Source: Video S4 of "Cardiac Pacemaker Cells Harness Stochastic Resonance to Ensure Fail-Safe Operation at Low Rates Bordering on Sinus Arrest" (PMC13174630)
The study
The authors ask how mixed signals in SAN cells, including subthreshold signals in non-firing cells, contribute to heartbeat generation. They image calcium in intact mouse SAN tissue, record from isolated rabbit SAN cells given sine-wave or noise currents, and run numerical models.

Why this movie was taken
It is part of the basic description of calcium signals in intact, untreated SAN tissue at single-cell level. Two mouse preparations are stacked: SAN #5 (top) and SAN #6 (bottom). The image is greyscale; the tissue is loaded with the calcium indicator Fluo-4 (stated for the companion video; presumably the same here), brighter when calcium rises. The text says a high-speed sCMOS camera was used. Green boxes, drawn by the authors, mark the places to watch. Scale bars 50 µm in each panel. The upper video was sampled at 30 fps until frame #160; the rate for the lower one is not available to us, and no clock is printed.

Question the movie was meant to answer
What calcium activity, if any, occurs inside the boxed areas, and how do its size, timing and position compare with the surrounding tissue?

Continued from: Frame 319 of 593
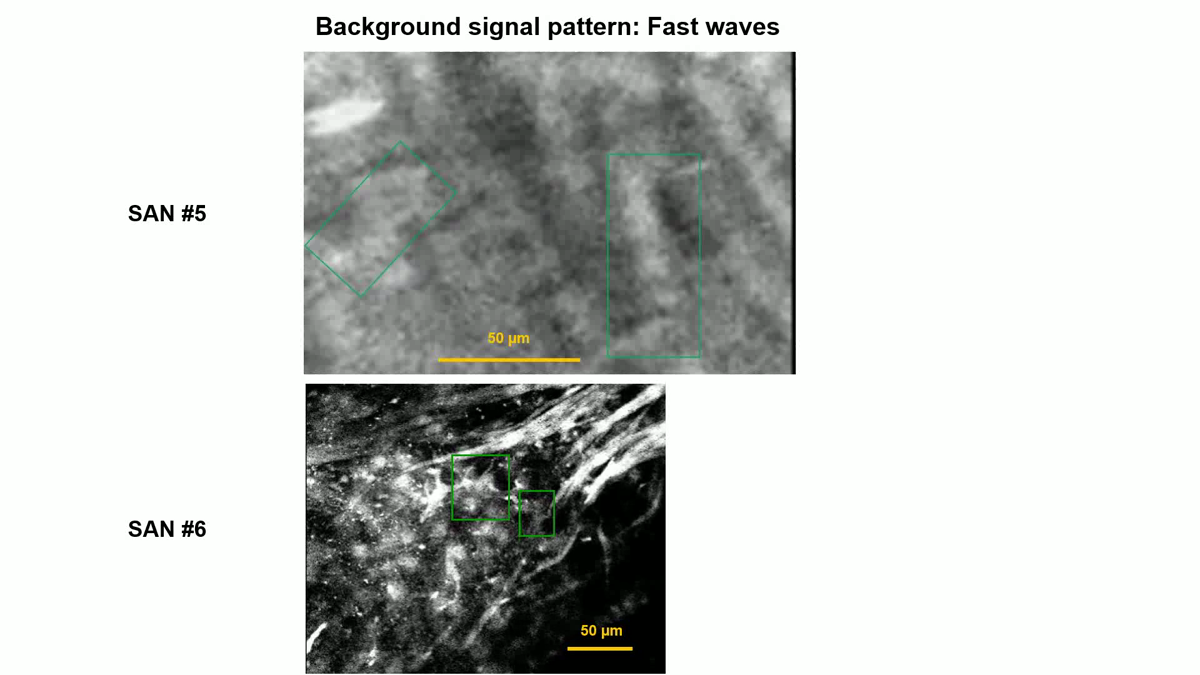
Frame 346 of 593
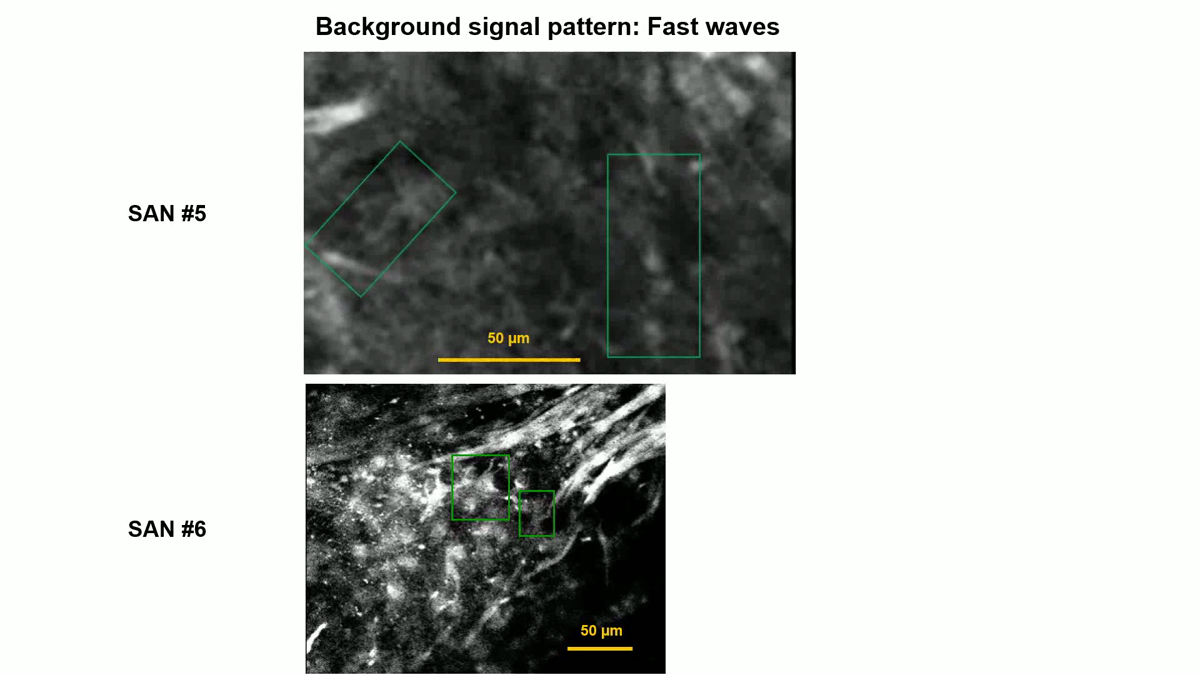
SAN #6's branched cell runs its full event and passes calcium on around the body. The hub is brightest near 324-326; by 328-334 it fades while the process facing the strands and then a patch on the far side of the body are bright. The shared beat from 336 adds a second release in that patch at 338-344, which then shrinks. As at 294-300, only the part that fired last releases again, probably because its sites were the least depleted or were still active when the beat arrived. By 344-346 the process away from the smaller box is lit again.

The smaller box's cell misses its usual timing: it stays low for most of the interval after the beat at 314 and peaks only near 335, as the next beat begins. Its release is therefore coupled loosely to the tissue.

SAN #5 replays 145-172, with beats at 319 and 336. The two separate release sites at 332-335, with a dark stretch between, are those of 158-161.

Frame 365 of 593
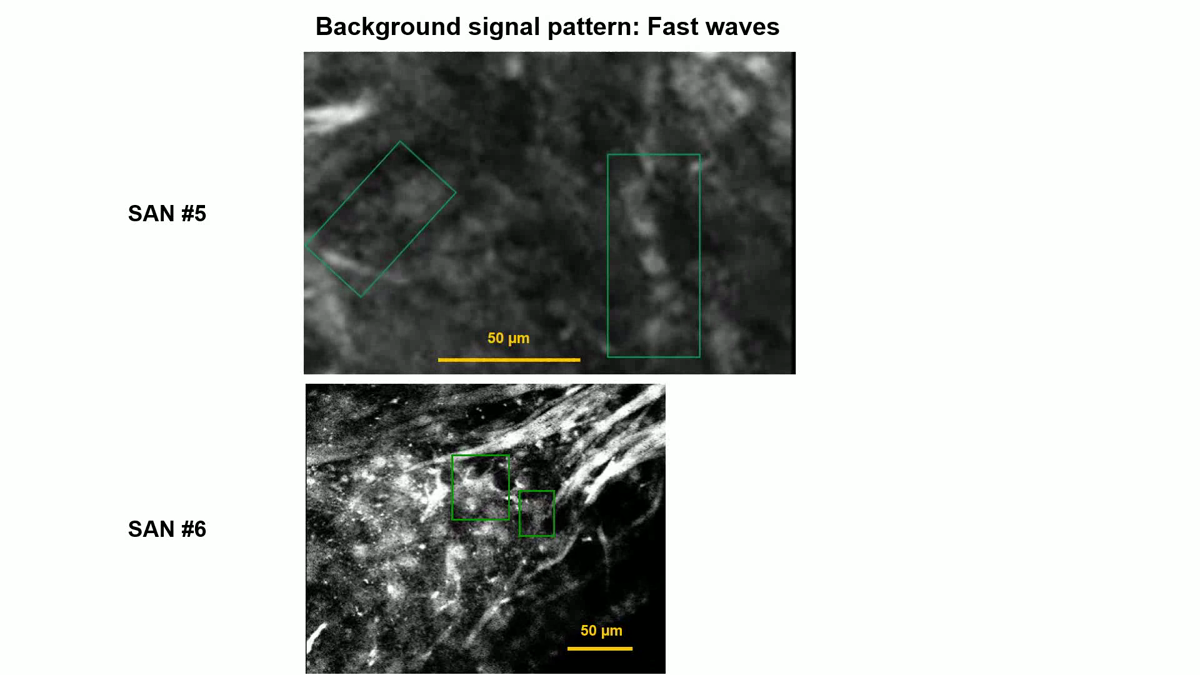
The branched cell in SAN #6's larger box starts its next event from a process. The spot in the process away from the smaller box moves about 9 µm inward between 350 and 356, arriving beside the hub as an older patch in the body fades. When the shared beat starts at 359, the hub ignites at that point and brightens steadily to 365, with weaker spots on other processes. A similar inward spread at 166-170 died out, so calcium arriving from a process is not enough by itself; the state of the hub or the beat probably decides the outcome.

The smaller box's cell rises with this beat and is near its peak at 363, earlier than usual, after the late event in the previous cycle.

SAN #5 reaches the end of its second pass at about 349 and starts its third: two sites lit at 349 are those of 173-176, and the bright stretch at 350-352 is the recording's opening. They are not converging waves, and the gap between the beats at 336 and 353 is not a real pause. The patch far along the longer arm at 362 repeats the one at 13.

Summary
Both preparations show a shared, rhythmic calcium rise, and the boxed cells release calcium on schedules of their own. SAN #5 is a recording of about 176 movie frames replayed: new passes begin at about 177, 350 and 523. It contains only 11 distinct beats, about 16 frames apart (roughly 0.5 s if 30 fps holds), consistent with action potentials raising calcium together, followed by clearance, presumably by SERCA and sodium-calcium exchange. Between beats the right-box cell has a compact middle site that lights about 4-10 frames after most beats, and a longer arm in which separate waves start at changing places. Two-way spread is clearest at 13-18 and 74-81. At 127 much of the arm lights almost at once.

SAN #6 does not repeat. Its strands and meshwork fire together about every 23 frames from 41 onward. The branched cell in its larger box makes 13 large events by the end of the movie at 593, each associated with every second shared beat.

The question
All four boxes hold local calcium activity. In SAN #5's right box it starts as patches under 10 µm and reaches 25-30 µm, mostly in diastole while neighbours are dim, with fronts moving at very roughly 50 µm/s if 30 fps holds. Other work gives about 10 µm for local releases in pacemaker cells [PMC10150214] and 50-100 µm/s for waves in mouse ventricular cells [PMC13754233]. The structure's line also brightens with beats, so a non-firing cell is not demonstrated; out-of-focus neighbours and contraction could contribute. In the tilted box a fainter cell, about 35 µm long, makes weaker releases that often pass from its centre to one end (43-50, 106-113).

In SAN #6's larger box, calcium starts in processes or the hub of a cell roughly 40 µm across, fills much of it, and peaks about ten frames after the shared rise begins. No abrupt whole-cell upstroke is seen. The smaller box's cell responds weakly, usually once per beat and several frames late. The lower panel's time base is unknown and its frames appear averaged over about three, so I give no speed there. Whether any of this helps trigger beats is not shown; one SAN #5 beat (97) came on time after almost no release in the right-box cell.

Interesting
First, SAN #6's branched cell locks one large event to two beats, with occasional local release on the skipped beat (294-300). Sites may need more than one cycle to recover, or the cell may be a slower oscillator nudged by the tissue. I am sure of the pattern, not its cause. Pacing at different rates with simultaneous voltage and calcium imaging would separate these.

Second, the branched cell's identity is open. It could be a pacemaker cell with thin extensions, or an interstitial cell such as the S100B-positive cells described in this node [PMC10150214]. Confidence is low. Staining the same cell for HCN4 and S100B, then testing ryanodine and IP3 receptor block, would decide it.

Third, in SAN #5 the middle site and the long arm often fire on either side of a dark gap (61, 107, 158, 173). This could be one cell with several excitable ryanodine receptor clusters or cells lying end to end. Confidence is moderate that the sources are separate. A membrane marker with faster confocal imaging would tell.

